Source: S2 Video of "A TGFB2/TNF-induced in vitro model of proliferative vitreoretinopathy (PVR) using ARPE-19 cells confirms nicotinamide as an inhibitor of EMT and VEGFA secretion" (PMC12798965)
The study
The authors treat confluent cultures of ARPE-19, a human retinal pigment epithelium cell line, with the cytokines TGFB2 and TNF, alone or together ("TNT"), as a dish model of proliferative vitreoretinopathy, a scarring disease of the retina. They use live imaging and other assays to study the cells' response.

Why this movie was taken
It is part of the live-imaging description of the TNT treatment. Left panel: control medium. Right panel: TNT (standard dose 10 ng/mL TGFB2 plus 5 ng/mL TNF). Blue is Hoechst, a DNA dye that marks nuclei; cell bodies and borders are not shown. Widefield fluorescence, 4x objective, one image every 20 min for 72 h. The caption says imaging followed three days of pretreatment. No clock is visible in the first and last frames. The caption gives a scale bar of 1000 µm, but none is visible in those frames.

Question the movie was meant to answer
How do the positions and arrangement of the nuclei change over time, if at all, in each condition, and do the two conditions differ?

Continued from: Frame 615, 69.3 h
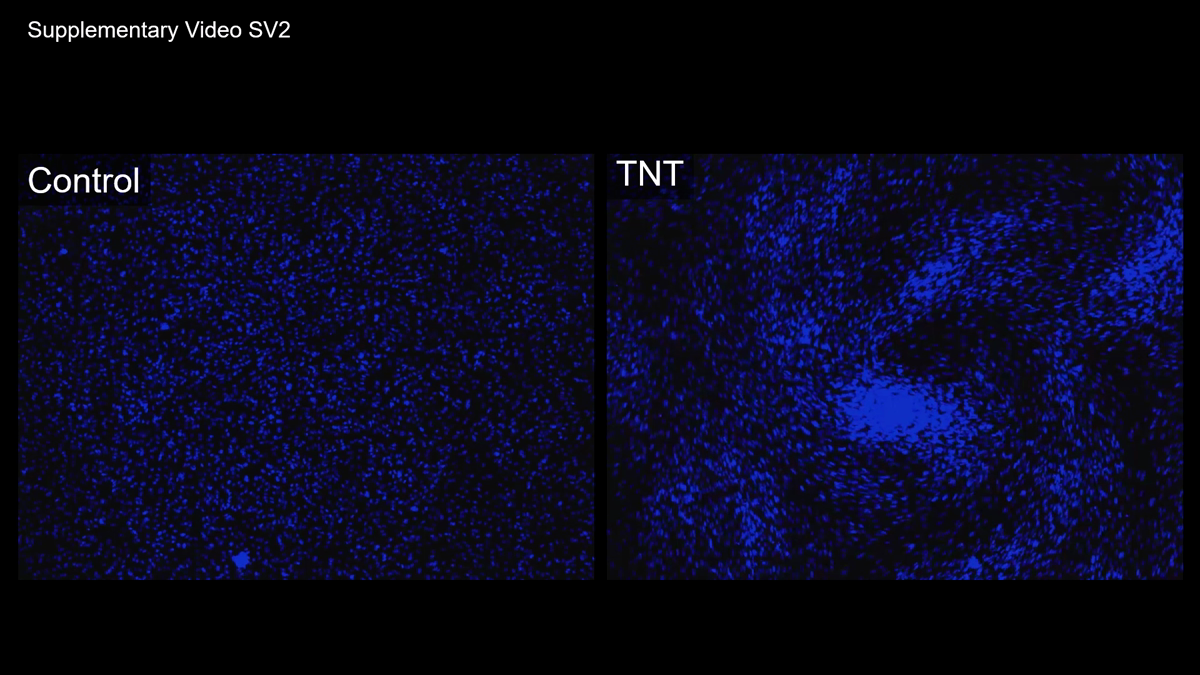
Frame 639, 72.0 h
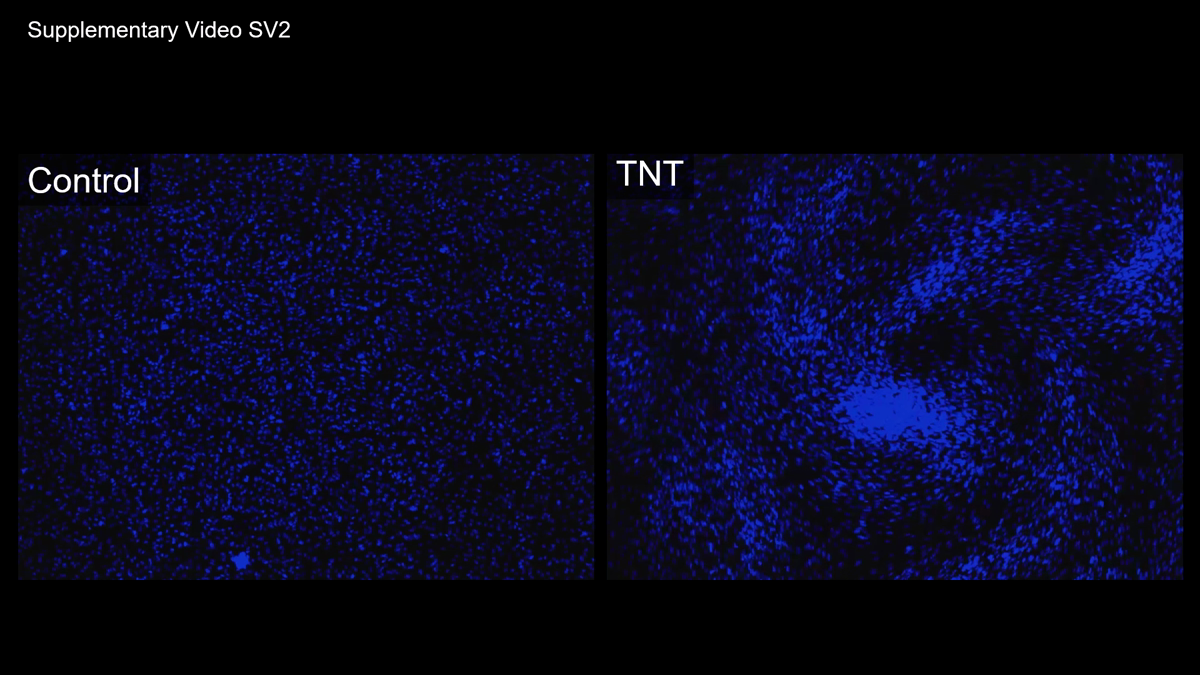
TNT cells are holding the central island as a dense mound while slow movement continues around it. Nuclei stay merged across a core whose position and outline barely change, which suggests that inward pull and resistance from crowding or adhesion are close to balance. Nuclei at its ends were still creeping inward over the last several hours, however, so gathering has slowed rather than stopped, and under three hours is too short to call this an endpoint.

The oblique streak remains a thin band that keeps its densest part, and slender nuclei still line the curved edge of the clearing down to the island. That arc is therefore persistent, but it shows no clear net flow of nuclei into the island. The knot in the long stream keeps its density; the compact spot near the lower border becomes less distinct within a crowd that persists there.

Control cells remain dispersed around their unchanged clump and nearly still. Over 72 h, control nuclei evened out their spacing and then almost stopped moving, whereas TNT nuclei kept moving, aligned into streams, opened sparse lanes and built one lasting, highly compact focus. Contractility is a likely driver, but nuclei alone cannot separate it from collective migration.

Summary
TGFB2 and TNF are known to push RPE cells toward a mesenchymal, contractile, matrix-making state. Here only nuclei report the outcome. Both cultures began dispersed and equally mobile, near 0.16-0.17 µm/min. Control cells filled most edge gaps by 9 h, then slowed to near arrest by about 30 h and stayed dispersed. Their one clump drifted slightly but never recruited neighbours. TNT cells sped up to about 0.27 µm/min at 20-24 h and were still moving at about 0.11 at the end. They formed weak local streams by 16.5 h, bands by about 25 h and differently oriented domains by 32.5 h. Cells gathered at several sites by 41.5 h. The crowd in the long stream was densest at 37-39 h, then lost its inflow and dispersed. The central domain closed into a lens-shaped island by 50.8 h, drew in lengthwise by 60 h, and held as a mound to 72 h. In other ARPE-19 cultures both cytokines together also drive cells into piled-up aggregates (PMC5515442). Actomyosin tension passed between aligned cells and matrix is a likely driver, though collective migration could contribute or look alike.

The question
The movie answers clearly that, in these two fields, nuclear arrangement and motion change and the conditions diverge. Control nuclei go from uneven (0 h) to evenly spaced (16.5 h), then barely move (from about 30 h). TNT nuclei go from fairly even (0 h) to streams (16.5 h), crowds and lanes (41.5 h), and a compact island beside cleared ground (60 and 72 h). It answers only partly how this happens: nuclei can be followed over short times except in the densest crowds and show net inflow to them, but division cannot be excluded, and neither force, junctions nor matrix is visible. One field per condition cannot show reproducibility. With only the combination shown, neither cytokine's share can be judged; in that other study, either alone gave few aggregates (PMC5515442).

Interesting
1. The dense island shortened by about a third at nearly constant width (50.8-60 h), suggesting directional contraction. Moderately sure of the shape change, less of the cause. In the companion phase-contrast movie another TNT sheet tears at about 19-20 h and retracts from the hole, as a sheet under tension would. Test: traction force microscopy, myosin inhibition, or laser-cutting one tip to look for recoil.

2. Streams converged on several sites, yet the densest early crowd dispersed once its inflow stopped, and only the central one became highly compact. Orientation defects may seed crowds, with sustained inflow, density or adhesion deciding which condense. Speculative. Test: map nuclear orientation and flow before condensation across many fields, then impose defects with micropatterned substrates.

3. Control cells nearly stopped moving while TNT cells at similar density kept flowing. The cytokines may prevent a jamming-like arrest, so persistent motility could matter as much as contraction. The speed difference is clear; its cause and importance are not. Test: slow TNT cells without blocking myosin, or block contraction while sparing motility, and see which abolishes the island.

